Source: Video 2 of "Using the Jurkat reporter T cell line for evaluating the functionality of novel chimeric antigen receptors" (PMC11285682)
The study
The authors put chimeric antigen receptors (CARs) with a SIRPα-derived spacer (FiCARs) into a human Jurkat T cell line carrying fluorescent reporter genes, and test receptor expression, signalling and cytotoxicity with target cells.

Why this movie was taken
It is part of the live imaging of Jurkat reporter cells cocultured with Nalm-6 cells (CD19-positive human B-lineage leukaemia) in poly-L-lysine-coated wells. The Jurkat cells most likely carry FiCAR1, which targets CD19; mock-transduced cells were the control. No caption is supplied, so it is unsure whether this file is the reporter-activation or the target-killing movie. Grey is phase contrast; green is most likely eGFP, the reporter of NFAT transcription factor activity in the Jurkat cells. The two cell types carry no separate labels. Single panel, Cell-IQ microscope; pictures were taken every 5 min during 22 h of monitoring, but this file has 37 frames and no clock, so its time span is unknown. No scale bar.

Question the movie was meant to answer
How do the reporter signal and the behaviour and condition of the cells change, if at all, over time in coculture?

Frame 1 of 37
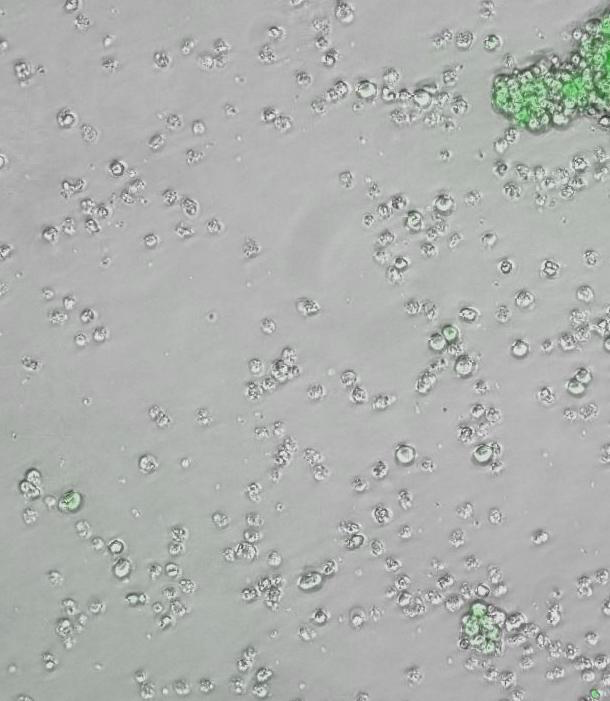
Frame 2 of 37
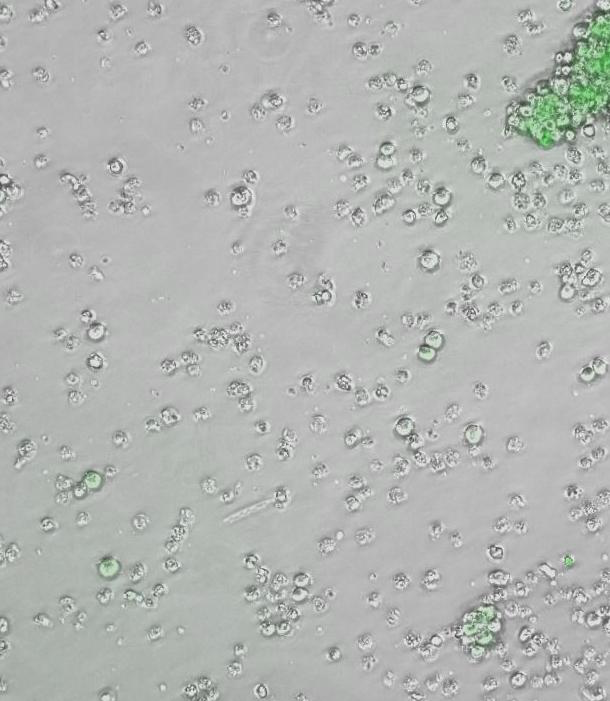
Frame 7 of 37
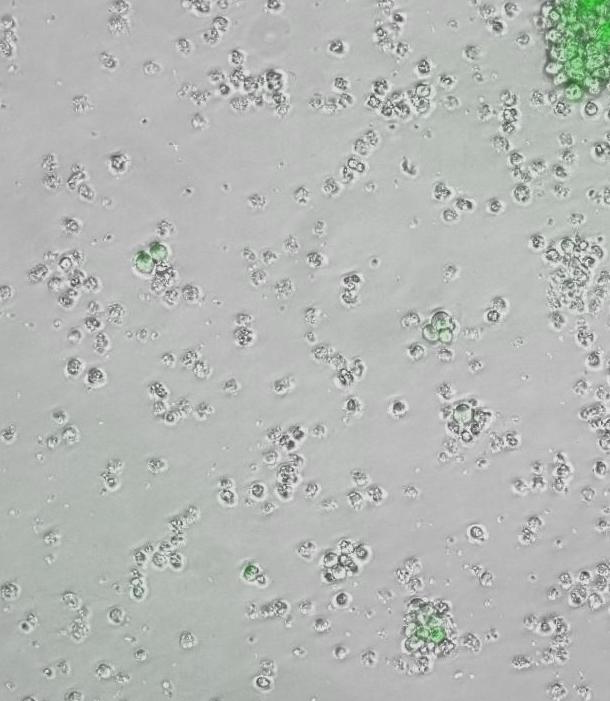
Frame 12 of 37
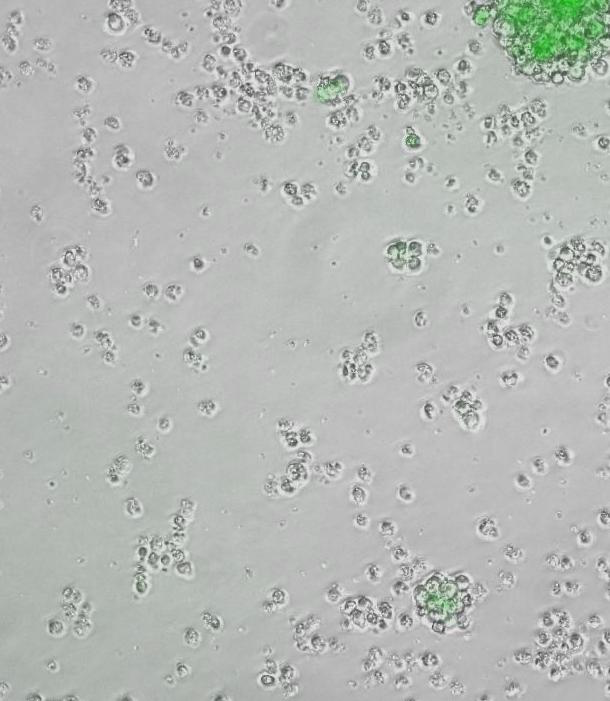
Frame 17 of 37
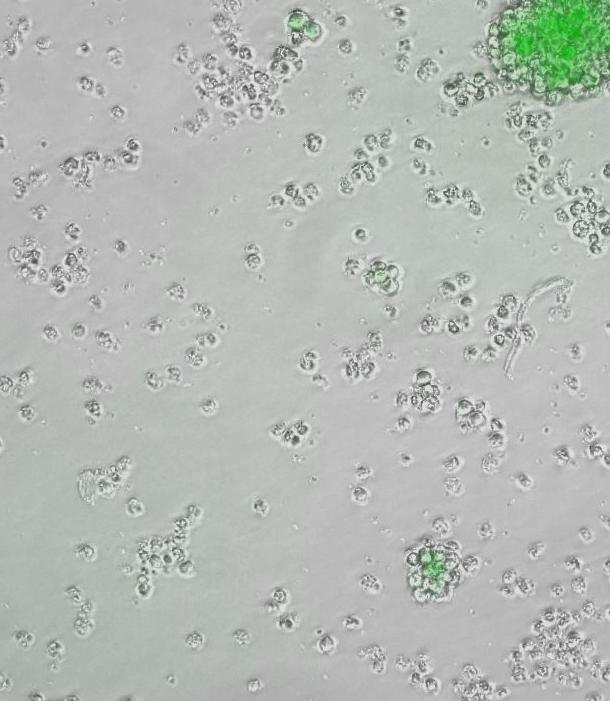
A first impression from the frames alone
Large aggregates round up like cohesive droplets, with an eGFP-rich interior and a poorer rim. Seen: the first aggregate begins tapered and ragged, rounds by about frame 17 and is a compact sphere by frame 33; both large aggregates show a strongly positive interior and a mostly eGFP-poor margin, with some positive rim cells (frame 31). Established: mixed cells can sort by differences in adhesion and cortical tension, the more cohesive type moving inside. Inference: CAR-activated Jurkat cells, probably with activated LFA-1, may sort inward while Nalm-6 or unactivated Jurkat cells coat them. That would set which T cells can reach targets. Greater thickness at the centre would give a similar look.

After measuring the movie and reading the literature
Rounding T-cell clumps: dim rims mostly reflect thickness
In a mixture of engineered reporter T cells and leukaemia cells, clumps become rounder and glow more in the middle, but in both big clumps this is close to what a ball of evenly glowing cells would show, and only one of two small clumps shows a clear, changing coat of non-glowing cells.

Tests that are missing or came out against sorting come first. No lineage label, optical section, LFA-1 block or usable mock control exists here, so sorting and its cause cannot be tested. A repeat in a second small cluster largely failed.

Activated T cells clump, and cohesive clumps tend to round up. The question was whether these also sort, with reporter-positive Jurkat cells inside and other cells outside.

Rounding is partly real, in the one large aggregate where it can be followed. In frame 1 its visible part is a tapered arm (solidity 0.73); from frame 16 it is smooth (0.97-0.99), and in frame 33 nearly circular. But it is cut by the field edge until frame 30, and bumps or a squarish outline return in frames 29-31 and 35.

Dim rims are seen in 2 of 2 large aggregates, but they are weak evidence for sorting. A ball of evenly green cells is also dimmer at its edge, because there is less of it to look through. With my traced edges, 7 of 7 aggregate-frames are dimmer at the rim than a uniform sphere. Moving the edge inward 6 px, half a cell or less, and allowing blur brings the uniform sphere close to the rim values in all 7. The larger aggregate is also brighter at its centre, as thickness predicts. A thin, patchy eGFP-poor layer remains possible.

In small cluster A cells are nearly resolvable. It becomes about 1.5 times larger, and in frames 8-19 its rim is poorer than a uniform dome in 8 of 8 frames at every edge trim. In frame 22 the deficit is absent under two of four trims. Whether it was absent at the start depends on the trim: 1 to 4 of the 4 early frames are already below. Small cluster B is clearly below in only 0 to 9 of 17 frames depending on trim, its lowest values coming from frames with joined masks. So 1 of 2 small clusters supports a colourless coat. Attachment to an existing green core is the simplest reading, but cells cannot be followed between frames.

The colourless cells cannot be named. One still in the paper labels green as reporter and grey as target, yet only 33% of FiCAR1 cells are eGFP-positive at 24 h. Video1 has aggregates but too little signal to test the layout.

The passages and figures read do not describe this layout. Activation-linked clumping, adhesion sorting and core placement of higher-affinity cells are known. Overall: ordinary compaction with mainly a thickness effect, plus a hint from one cluster.

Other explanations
1) Sorting by differential adhesion, activated Jurkat cells moving inward: about 8%. For: known principle, rounded shape. Against: no inward movement resolved; both large rims near the thickness expectation; 1 of 2 small clusters without a clear deficit.
2) Position-dependent activation without sorting: about 12%. For: only 33% of FiCAR1 cells are eGFP-positive at 24 h (Fig 3F), so reporter-negative Jurkat cells are expected. Untested without lineage labels.
3) Display effects (black-level cut, opacity blending, chroma blocks): a contributor. Blocks are visible; no raw fluorescence for this movie. Isolated green objects remain visible, so not everything dim is cut.
4) Phase halo or defocus places the edge too far out: a contributor and the main uncertainty; a 6 px shift decides the result.
5) Drift into view: explains part of the early rounding.

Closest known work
Nearest: PMC9892004 (passages opened). Engineered adhesion molecules with ICAM-1 or integrin tails, CD19/anti-CD19 scFv among the pairs; higher-affinity cells sort to the cluster core. Same: antigen-scFv adhesion and a core position for more adhesive cells. Differs: L929 fibroblasts, labelled cell types, confocal, no T-cell activation reporter.
PMC7788919 (passages opened): E-cadherin-null embryonic stem cells first envelop wild-type cells, later reversed. Same: green core, unlabelled coat. Differs: cell type, known genotypes.
PMC6143661 (passages opened): activated CD8 T cells aggregate; anti-LFA-1 or anti-ICAM-1 reduces it. Same: activation-linked clumping. Differs: no core/rim layout in passages read.
Left as new: only a reporter-negative coat on 1 of 2 small clusters in a CAR-Jurkat coculture, cause untested. Searches showed no such layout in titles or openings; other hits not opened.

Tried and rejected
Automatic phase masks joined loose cells and set the edge too far out; replaced by hand-traced edges with a 6 px test. Guessed coordinates missed two single cells (value equals background); isolated green objects were found by detection. The first small-cluster profile included the phase halo; trimming by 4 or 7 px and by fraction of radius weakened the claimed early-to-late change. A second small cluster, added as a repeat test, did not clearly repeat the effect.

